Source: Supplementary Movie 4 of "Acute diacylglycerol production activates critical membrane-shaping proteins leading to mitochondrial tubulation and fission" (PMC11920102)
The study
The authors change the lipids of the outer mitochondrial membrane (OMM) in living cells and follow mitochondrial shape and membrane-shaping proteins. Rapamycin (100 nM) joins an FRB anchor on the OMM to a cytosolic FKBP-tagged enzyme, BcPI-PLC3A, an engineered bacterial phospholipase C that cuts the lipid phosphatidylinositol to make diacylglycerol. Drp1 is a dynamin-like GTPase involved in mitochondrial division.

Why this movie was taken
It is a close-up of a small region of a COS-7 cell with its own Drp1 gene intact, after rapamycin. Three panels show the same field: left, OMM-FRB (ECFP, green), marking the OMM; middle, mCherry-Drp1 (magenta), expressed in addition to the cell's own; right, the overlay. The enzyme channel is not shown. Live confocal imaging; panels are 5 µm wide. The labels give 0–50 sec, a frame interval of 0.93694 s, and 50 frames shown at 5 frames/s; the file has 304 frames, so each image probably repeats about six times.

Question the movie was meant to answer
What, if anything, happens to the mitochondria and to the Drp1 signal during this period after rapamycin, and how do the two relate in place and time?

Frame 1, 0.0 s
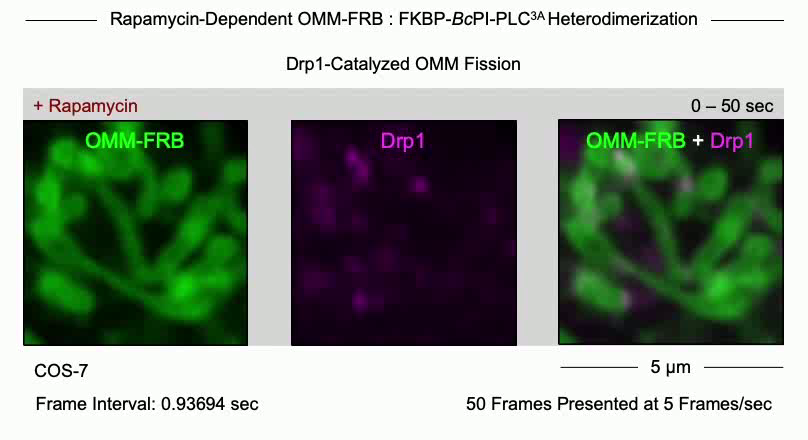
Mitochondria in this COS-7 cell form a network whose shape depends on the balance between fusion and division. From other work, Drp1 cycles between the cytosol and the outer membrane, where it assembles into oligomers around tubules and uses GTP hydrolysis to constrict them; most never cut, with only about 6% of bright puncta taking part in a division over 10 min in U2OS cells [PMC4755738]. Rapamycin should be bringing the phospholipase to the OMM, where it would convert phosphatidylinositol into diacylglycerol and so could alter membrane curvature or Drp1 binding. The enzyme is not shown here, but the paper's companion movie of the whole cell contains this same field from time zero. It starts about 3–5 s after rapamycin, and its enzyme signal is then only weakly concentrated on these tubules.

At this moment the network is still partly connected: OMM-FRB outlines long, slender tubules that meet thicker ones at a junction, alongside short rods and ovals that look separate in this plane. Drp1 is already gathered in a few discrete puncta over a dim background, with the clearest ones on or beside OMM, including one at the end of a short mitochondrion. These may be division sites, remnants of earlier division, or idle assemblies. With no pre-rapamycin frame and so little time since rapamycin, the short forms were probably there beforehand. The long tubules are where a Drp1-marked cut would be easiest to recognise.

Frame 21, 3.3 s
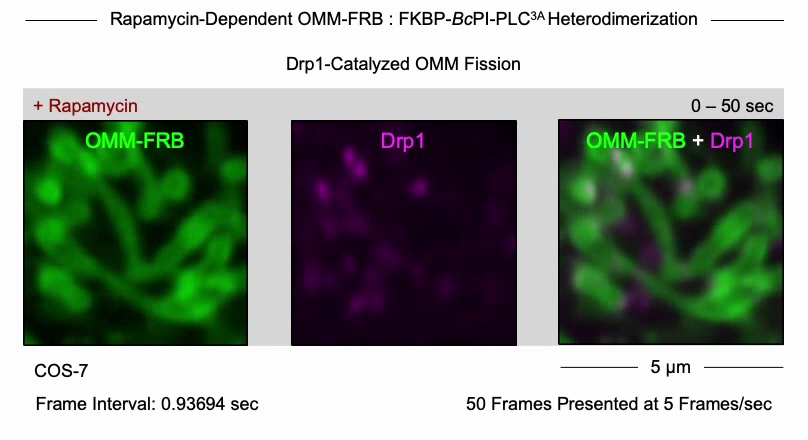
The mitochondrion along the left edge probably divides or pinches here. Its OMM is elongated and continuous at first; the signal between its bright round upper body and the part below falls from about 2.6 s, leaving a clear dip by 3.3 s. A Drp1 punctum on the round body begins to brighten at about 1.3 s, before the dip, and is strongest as it deepens. Yet Drp1 sits over the body itself, about 0.4–0.5 µm from the dip, rather than at the narrowing. The order would suit Drp1-assisted division, but the place does not show Drp1 acting at the pinch, and a connection slipping out of the focal plane would look similar.

Drp1 elsewhere shows that occupancy alone does not predict a cut. The pair where the slender tubule reaches the upper cluster sharpens and the punctum between two short mitochondria persists, without a clear new break at either; the one at the end of the lower short mitochondrion dims. Both long tubules stay connected. So soon after rapamycin, and without an earlier reference, ordinary division is as good an explanation as any lipid effect.

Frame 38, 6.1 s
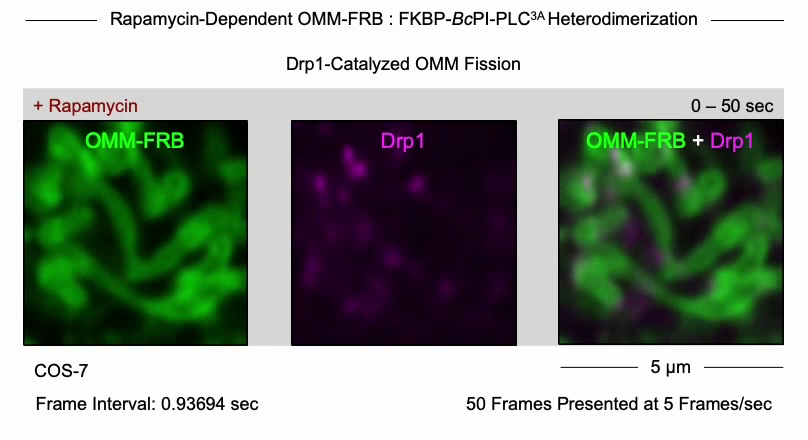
The lower long tubule loses its apparent connection to the short mitochondrion on the left edge, the lower partner left by the earlier split. The OMM ran from one into the other at first. By about 4.6 s the short one lies as a separate stubby rod, and a dark gap widens to 6.1 s, while the tubule's end now meets or overlaps the lowest short mitochondrion. This could be a second division, but sliding of crossed mitochondria fits equally well, and no bright Drp1 punctum marks the break, only diffuse signal. Fusion with the new neighbour cannot be inferred from contact alone.

Drp1 at the upper clusters stays put without a new cut. The signal beside the junction of the two other tubules condenses into a more distinct punctum, making it a candidate assembly site, yet the OMM there remains continuous. The earlier round body dims and blends toward the upper cluster, probably moving partly out of focus, so its isolation is less certain than I suggested.

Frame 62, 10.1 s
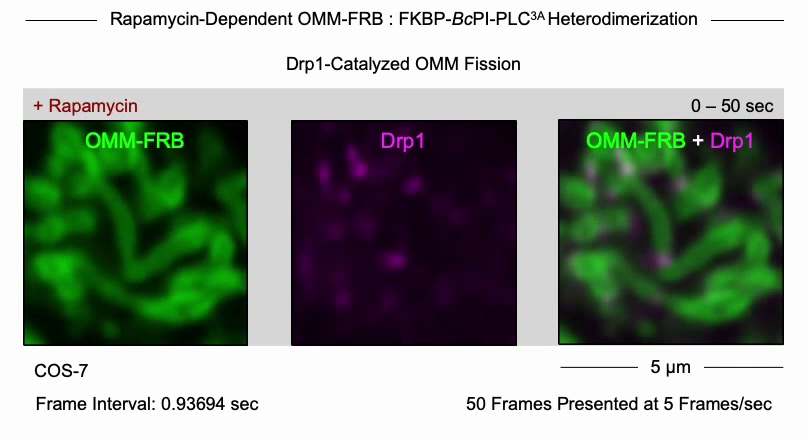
Drp1 is building up at the bend where the slender tubule meets the thicker one, the site flagged earlier as a candidate. The punctum there is faint at first, brightens over several acquired images, and by 10.1 s is among the brightest in the field, elongated across the lower end of the slender tubule. This fits Drp1 oligomers growing on the OMM or smaller clusters merging there, although a cluster moving into focus could add to the rise. The OMM beneath remains continuous and is narrow at the bend, so assembly has gone ahead of any visible cut. Whether the lipid change favours this site cannot be judged here.

Drp1 at the upper clusters persists without a clear new break, while the faint punctum on the lower right mitochondrion fades, showing that assemblies turn over independently. The round body on the left edge is again a distinct oval with a gap below it, so my doubt about its isolation eases. The lower long tubule still reaches the lowest short mitochondrion.

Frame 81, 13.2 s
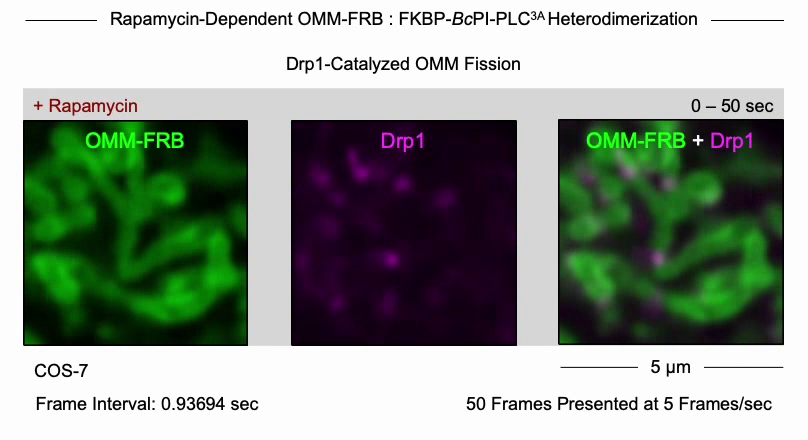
A short mitochondrion swings in against the side of the slender tubule, so the two now form a Y. They are separated by a dark gap at 10.1 s; the gap closes from about 11.6 s, and by 13.2 s OMM signal runs continuously from the tubule into a neck ending in a round head. Transport or tension on the network probably drives the movement. The contact could be a tether, an overlap or the start of fusion, but OMM-FRB alone cannot show that the membranes have merged. A Drp1 punctum shifts slightly with this mitochondrion and lies near the new junction, while a weaker one appears on its rounded head.

The Drp1 assembly at the bend stays in place but becomes rounder and more compact, as expected if oligomers are tightening around a narrow tubule, though a turning cluster would look alike. The OMM still passes through it uncut, so several seconds of strong Drp1 occupancy have not yet produced division. The leftmost upper cluster weakens without a clear break.

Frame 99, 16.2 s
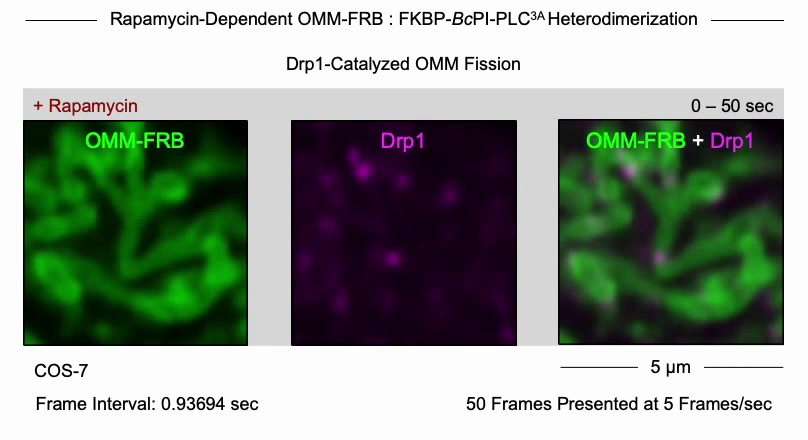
Drp1 still holds the bend without producing a visible cut. Its punctum stays compact and fixed to the same spot through 16.2 s, while the OMM remains thin but continuous from the slender tubule into the thicker one. Once assembled, Drp1 here has probably reached a stable, constricted or waiting state; fluorescence cannot show whether it forms a complete ring.

Drp1 at the upper cluster redistributes instead. The elongated signal resolves into a small and a large spot, and the large one beside the branch of the slender tubule brightens by about a quarter until it clearly outshines the bend, consistent with local recruitment or clusters merging there, without a clear break. Drp1 at the far left weakens and the faint patch on the lower long tubule fades, so assemblies keep turning over independently.

The Y contact persists, with its neck still spanning to the rounded head and a Drp1 punctum on the head's outer side. Lasting contact favours a tether or fusion over a passing touch, but does not prove membrane merger. The far end of the thicker tubule now appears to reach a mitochondrion at the right edge, perhaps just by overlap.

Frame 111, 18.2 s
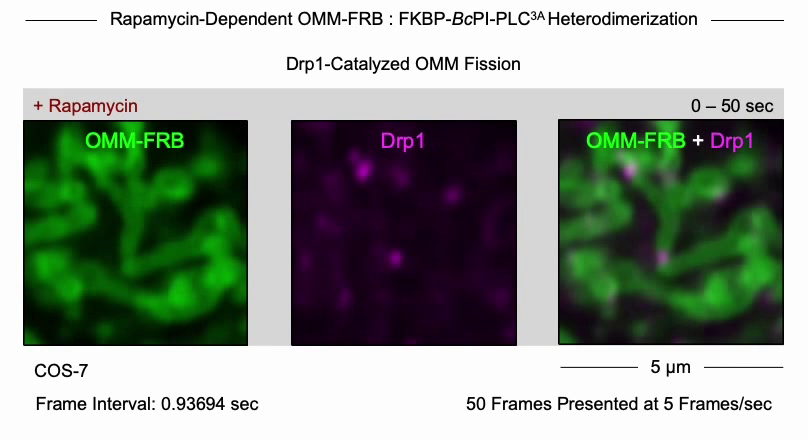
Drp1 stays locked on the bend as the OMM beneath it draws into a sharper, thinner corner. The broad turn at 16.2 s becomes by about 17.5 s a small point where the slender and thicker tubules meet, and the compact punctum moves with it by a fraction of its own width. Drp1 that follows the membrane is probably bound there rather than passing by. The narrowing could reflect Drp1 constriction, pulling on the tubules or slight tilting, and it is close to the resolution limit. OMM signal still crosses the site, so I would not call division yet.

The thicker tubule's far end now meets a well-defined hooked mitochondrion at the right edge, through movement or refocusing; whether they are joined remains open. The Y contact and its head-associated Drp1 persist. Among the upper assemblies, one punctum stays strong while its small neighbour and the spot near the Y junction dim, so Drp1 occupancy is increasingly confined to a few stable sites.

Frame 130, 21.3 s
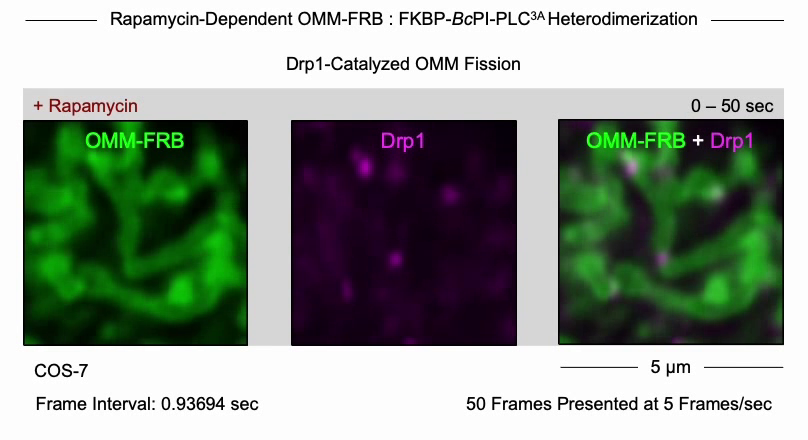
Drp1 settles into the cleft where the lower long tubule abuts the short mitochondrion at its left end, making this a second candidate division site. The punctum is not new: the one already sitting at the end of the short mitochondrion slides about 0.1 µm into the cleft between 18.2 and 21.3 s and brightens only slightly. Around it the short mitochondrion becomes a more distinct body and the tubule's end curves, leaving a dim connection whose OMM brightness hardly changes. Drp1 is thus present before the bodies become distinct. This could be an oligomer moving along the OMM to a constricted place, as described in other cells [PMC4755738], or a cluster carried along as two touching mitochondria shift. A complete cut is not resolved.

Drp1 at the bend is at its brightest at about 20.6 s and stays compact while OMM still crosses it, so this long-lived assembly has not yet divided the tubule. The neck of the Y contact becomes thinner and dimmer as Drp1 persists on the head, which weakens the case for stable fusion there. A faint OMM strand also becomes visible along the right edge, probably entering focus.

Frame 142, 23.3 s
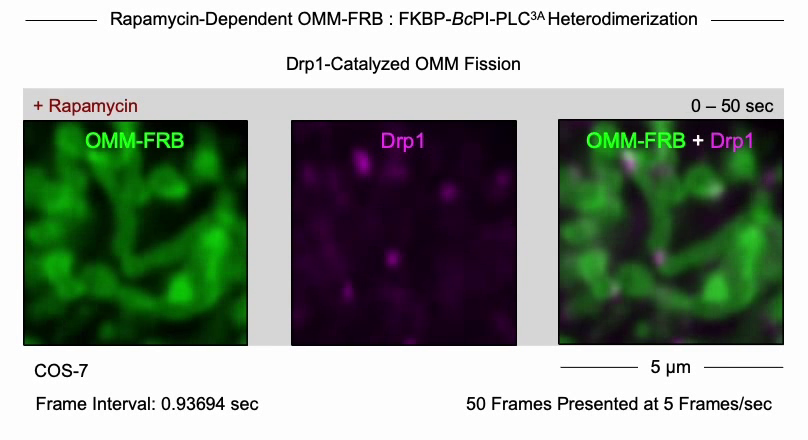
The lower long tubule's left end swells into a rounded bulb beside the short mitochondrion, leaving a clearer notch between them with Drp1 still on it. The end is a thin, curved hook at 21.3 s, fills out by about 22.3 s and is distinctly round by 23.3 s. A constriction can leave such a shape as membrane and contents gather on either side, so the candidate site grows stronger, but rotation or refocusing of the tip could do the same. A dim OMM bridge remains, so this is not yet a resolved cut.

The Y contact loosens further: its neck fades and the head becomes a compact oval, almost apart from the slender tubule by 23.3 s. Drp1 stays on the head's far side, away from the parting neck, which favours release of a transient contact over a Drp1-driven cut there. Drp1 holds the bend with OMM still crossing it, while another punctum becomes visible near the upper right edge, by recruitment or entry into focus.

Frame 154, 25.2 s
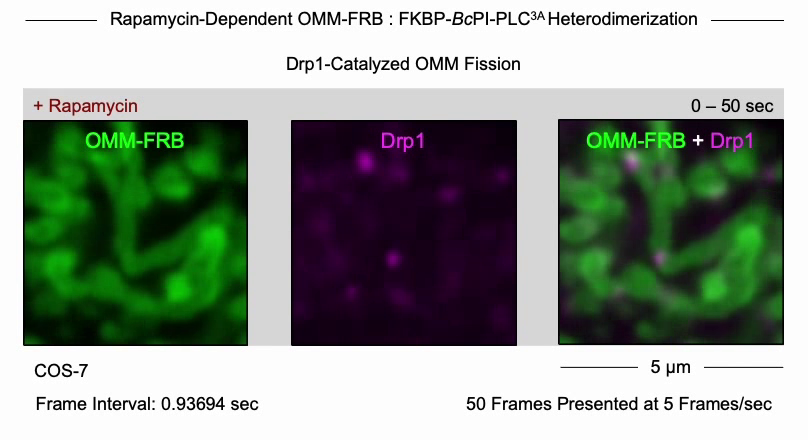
Drp1 weakens but does not leave the notch at the left end of the lower long tubule, and no cut is resolved. Its punctum begins to dim after about 23.6 s yet stays in place, while the OMM bridge between the rounded bulb and the short mitochondrion becomes slightly brighter. Partial Drp1 disassembly with the constriction relaxing would explain both, though a small tilt could too. That weakens the site as a division in progress. A second, diffuse Drp1 patch strengthens from about 23.6 s just past the bulb, where the tubule narrows, probably by new recruitment.

The former Y contact has come apart further. From about 24.3 s the slender tubule carries a small side bulge facing the oval head, with a narrow dark gap between them, as if a tether or neck had drawn back. Drp1 on the head's far side dims too, so it again gives no sign of driving this separation.

Drp1 at the bend is unchanged, with OMM still crossing it, and the strongest upper punctum also persists. The left-edge mitochondria resolve into more distinct ovals without a bright punctum between them, probably through small movements or refocusing.

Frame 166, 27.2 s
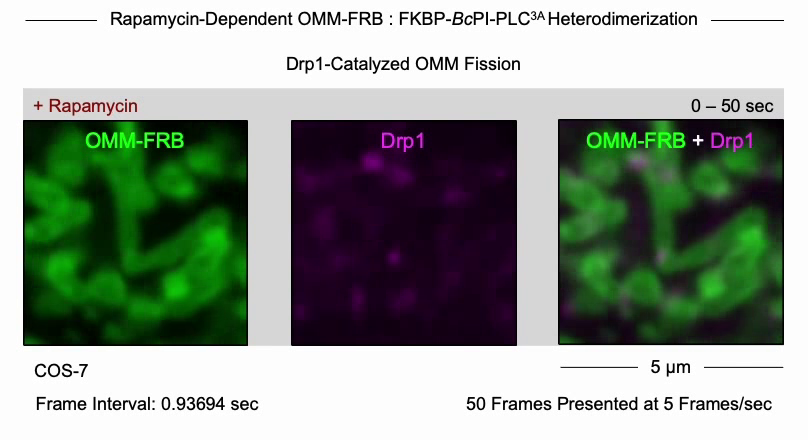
The lower long tubule narrows on both sides of its rounded bulb, as if a short segment were being pinched off. The bulb merges broadly with the tubule at 25.2 s; from about 26.2 s a notch forms on the tubule side, and by 27.2 s the bulb is a compact round body with only dim OMM bridging either flank. Drp1 sits on both flanks: the notch punctum beside the short mitochondrion persists, dimmer and more diffuse, while the tubule-side patch reaches its strongest at about 26.6 s. That patch was present before its notch became clear, which fits Drp1 helping to constrict there. Neither cut is resolved, and bulging or tilting remains possible.

Drp1 at the bend loses about a third of its brightness in the last acquired image while the OMM stays continuous. The strongest upper punctum and the one on the oval head dim by a similar fraction at the same moment. This could be disassembly at several sites together or a change of focus that affects Drp1 most, although OMM outlines stay about as sharp. A neighbouring upper spot becomes more distinct. The oval head remains apart from the slender tubule.

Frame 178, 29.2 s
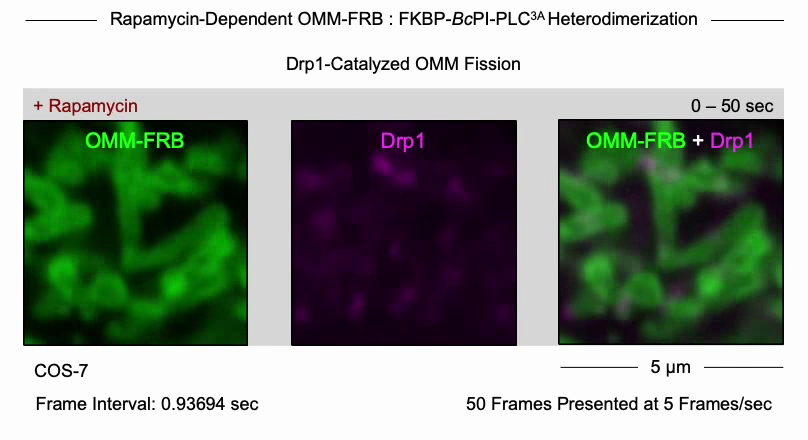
Drp1 largely leaves the bend, and the OMM there is not yet cut. Its compact punctum is still distinct until about 27.9 s, then drops within about one acquired image to a faint remnant, roughly a third of its strength at 26–27 s. The upper punctum and the one on the oval head dip too, but recover by 29.2 s while the bend does not, so local disassembly explains the later loss better than general focus drift. The remnant also shifts slightly up the slender tubule, where the OMM is becoming dimmer just beyond the corner. Over the last few seconds the brightest Drp1 puncta have become fewer without a fall in the average Drp1 signal, which suggests redistribution from puncta more than bleaching.

The oval head and the slender tubule come together again. The tubule's side bulge grows toward the head by 27.9 s, and from about 28.2 s OMM signal bridges the gap. Such repeated contact fits a tether that never fully released or a transient fusion attempt; overlap remains possible, and no strong Drp1 punctum marks the bridge.

The bulb on the lower tubule keeps its notches and diffuse Drp1 patches on both flanks, without a resolved cut.

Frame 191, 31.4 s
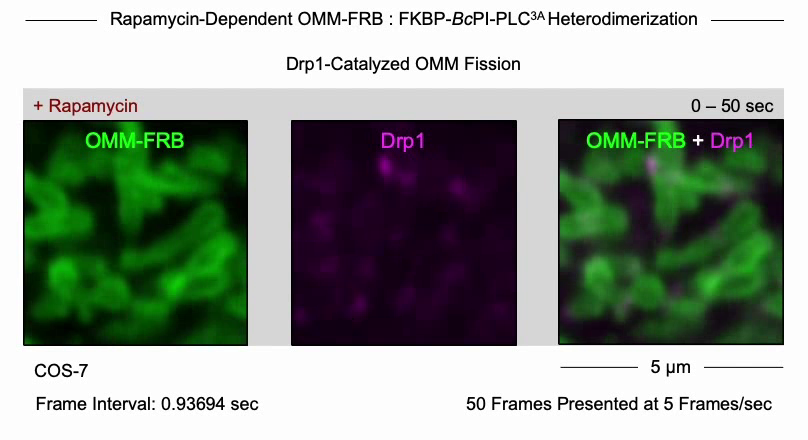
The slender tubule now divides just above the bend, the clearest fission candidate so far. OMM-FRB still runs through to the corner at 29.2 s, thins by about 30.4 s, and by 31.4 s the slender tubule tapers to a tip with a dark gap before the thicker tubule's blunt end. The gap opens on the slender tubule about 0.4 µm from where the compact Drp1 punctum sat for almost 20 s, so the corner itself stays with the thicker tubule.

A faint Drp1 remnant moves that same distance up the slender tubule and lies on the thinning neck from about 30.4 s as the gap appears. Drp1 may have slid or reassembled onto the neck that finally broke, with only a little needed for the last step; tension on a weakened tubule could also have finished it. Tilting out of focus is less likely, since both ends stay sharp, but a thin tether could remain.

Drp1 condenses into a brighter punctum beside the upper slender tubule, with no cut there. The thicker tubule also parts from the hooked mitochondrion at its far end, without a strong punctum, probably ending overlap or contact.

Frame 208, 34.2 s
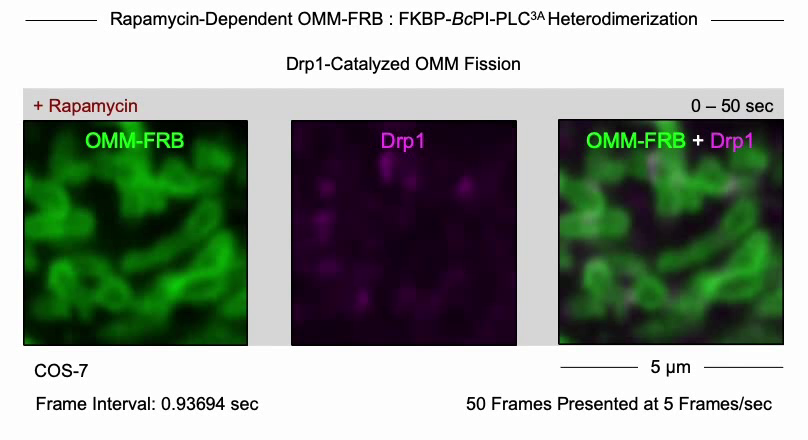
The break at the bend now looks like a completed division, because the two ends keep moving apart. The slender tubule's tapered tip draws back toward the upper cluster by about 0.3 µm, mostly by 33–34 s, leaving a short, blunt stump. The thicker tubule stays nearly put with a rounded end, and the gap between them widens. Such retraction fits release of tension and the membrane relaxing after a cut, though the slender tubule could also be partly tilting out of focus. The faint Drp1 remnant near the slender tip fades by about 33 s and neither new end carries a bright punctum, so the last Drp1 probably disassembled soon after scission.

The oval head now merges with the stump and its side bulge in a broad lobed mass, where contact, overlap and fusion cannot be told apart. The upper Drp1 punctum dims and stretches while spots at the right and left edges sharpen, so assemblies are still redistributing. A small Drp1 spot remains by the notch between the lower bulb and the short mitochondrion, but OMM still arches between them, uncut.

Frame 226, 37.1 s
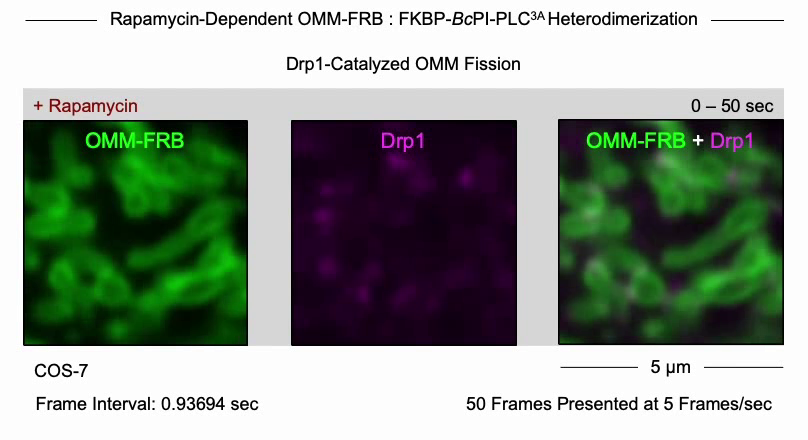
The daughters of the cut at the bend stay apart, so the division persists rather than reversing. From about 35.6 s the lobed mass on the slender side resolves into two rounded lobes: the stump and the side bulge it already carried before the cut. By 37.1 s OMM-FRB outlines the stump as a small ring, as expected when an optical section passes through a membrane-bound body with a closed, rounded end. That supports a sealed daughter, although refocusing contributes. The oval head lies farther to the side, still joined to the mass by a band of OMM in which contact and fusion cannot be told apart. The thicker tubule keeps a smooth, rounded end, so most of the recoil appears to be over.

Drp1 does not return to either new end. The upper punctum spreads into a dim patch, while spots at the right and left edges persist and one beside the lower short mitochondrion brightens, without a new cut there.

The lower bulb also becomes ring-like and more distinct. Drp1 remains in its notch, but the OMM arch to the short mitochondrion, though dim, is still visible, so division there remains unresolved.

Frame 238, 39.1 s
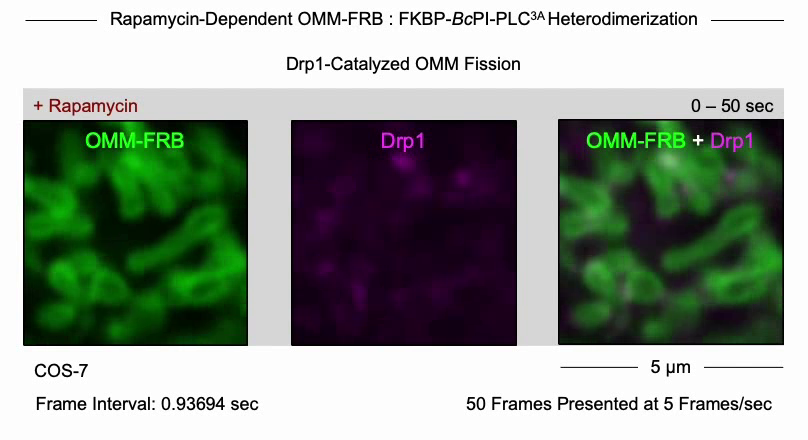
The stump left by the cut at the bend and the side bulge next to it now draw apart as two fingers. Their lobes are only shallowly notched at 37.1 s; mostly in the last acquired image, a dark cleft opens between them, leaving two parallel, blunt fingers below the upper cluster. A weak Drp1 spot lies at the base of the cleft, on the OMM of the bulge, so this could be a further division in progress, or two closely packed mitochondria coming apart. They may still join higher up, where the OMM is crowded. The thicker tubule keeps its rounded end, and the gap from the bend cut persists without Drp1 at either side.

The lower bulb becomes more angular and presses closer to the short mitochondrion, with the OMM arch still joining them. On its other flank the link to the lower tubule looks dimmer, but a cut is not resolved. Drp1 near the notch stretches into a streak without losing peak brightness, so it has probably spread along the contact. The left-edge spots fade while the upper punctum holds, which points to local disassembly more than bleaching, though uneven focus could contribute.

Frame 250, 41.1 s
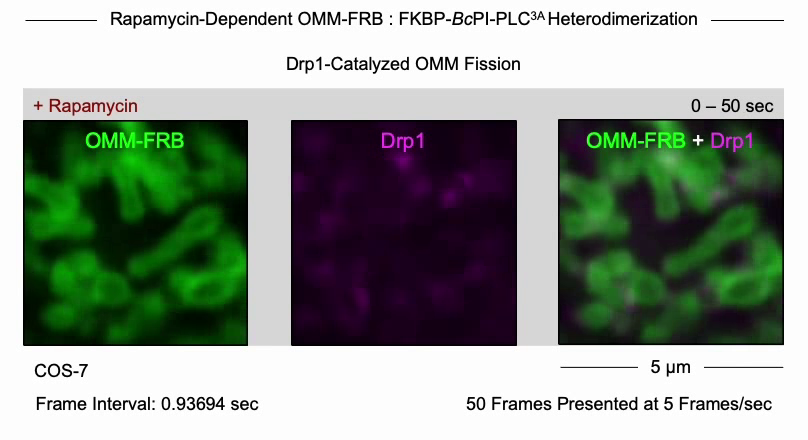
The mitochondria left by the cut at the bend keep moving independently, with no sign of rejoining. Of the two parallel fingers, the one nearer the thicker tubule draws up and sideways into the crowded upper cluster, mostly in two steps at about 40 s and 41 s, leaving the other as a lone blunt finger. The thicker tubule is now an isolated, club-shaped rod with OMM outlining its wider end, so it is probably a free daughter, at least in this plane.

Drp1 still avoids the ends left by that cut. Instead, its spot near the upper right resolves into a pair by about 40 s and brightens by 41.1 s, through local assembly, splitting or refocusing; the dim OMM there shows no new break.

The lower bulb rounds up as its arch-shaped neighbour becomes more lobed, and a Drp1 streak persists at their contact. The broad dark gap toward the lower tubule, already there at 39.1 s, now favours separation on that flank, although its moment was not resolved.

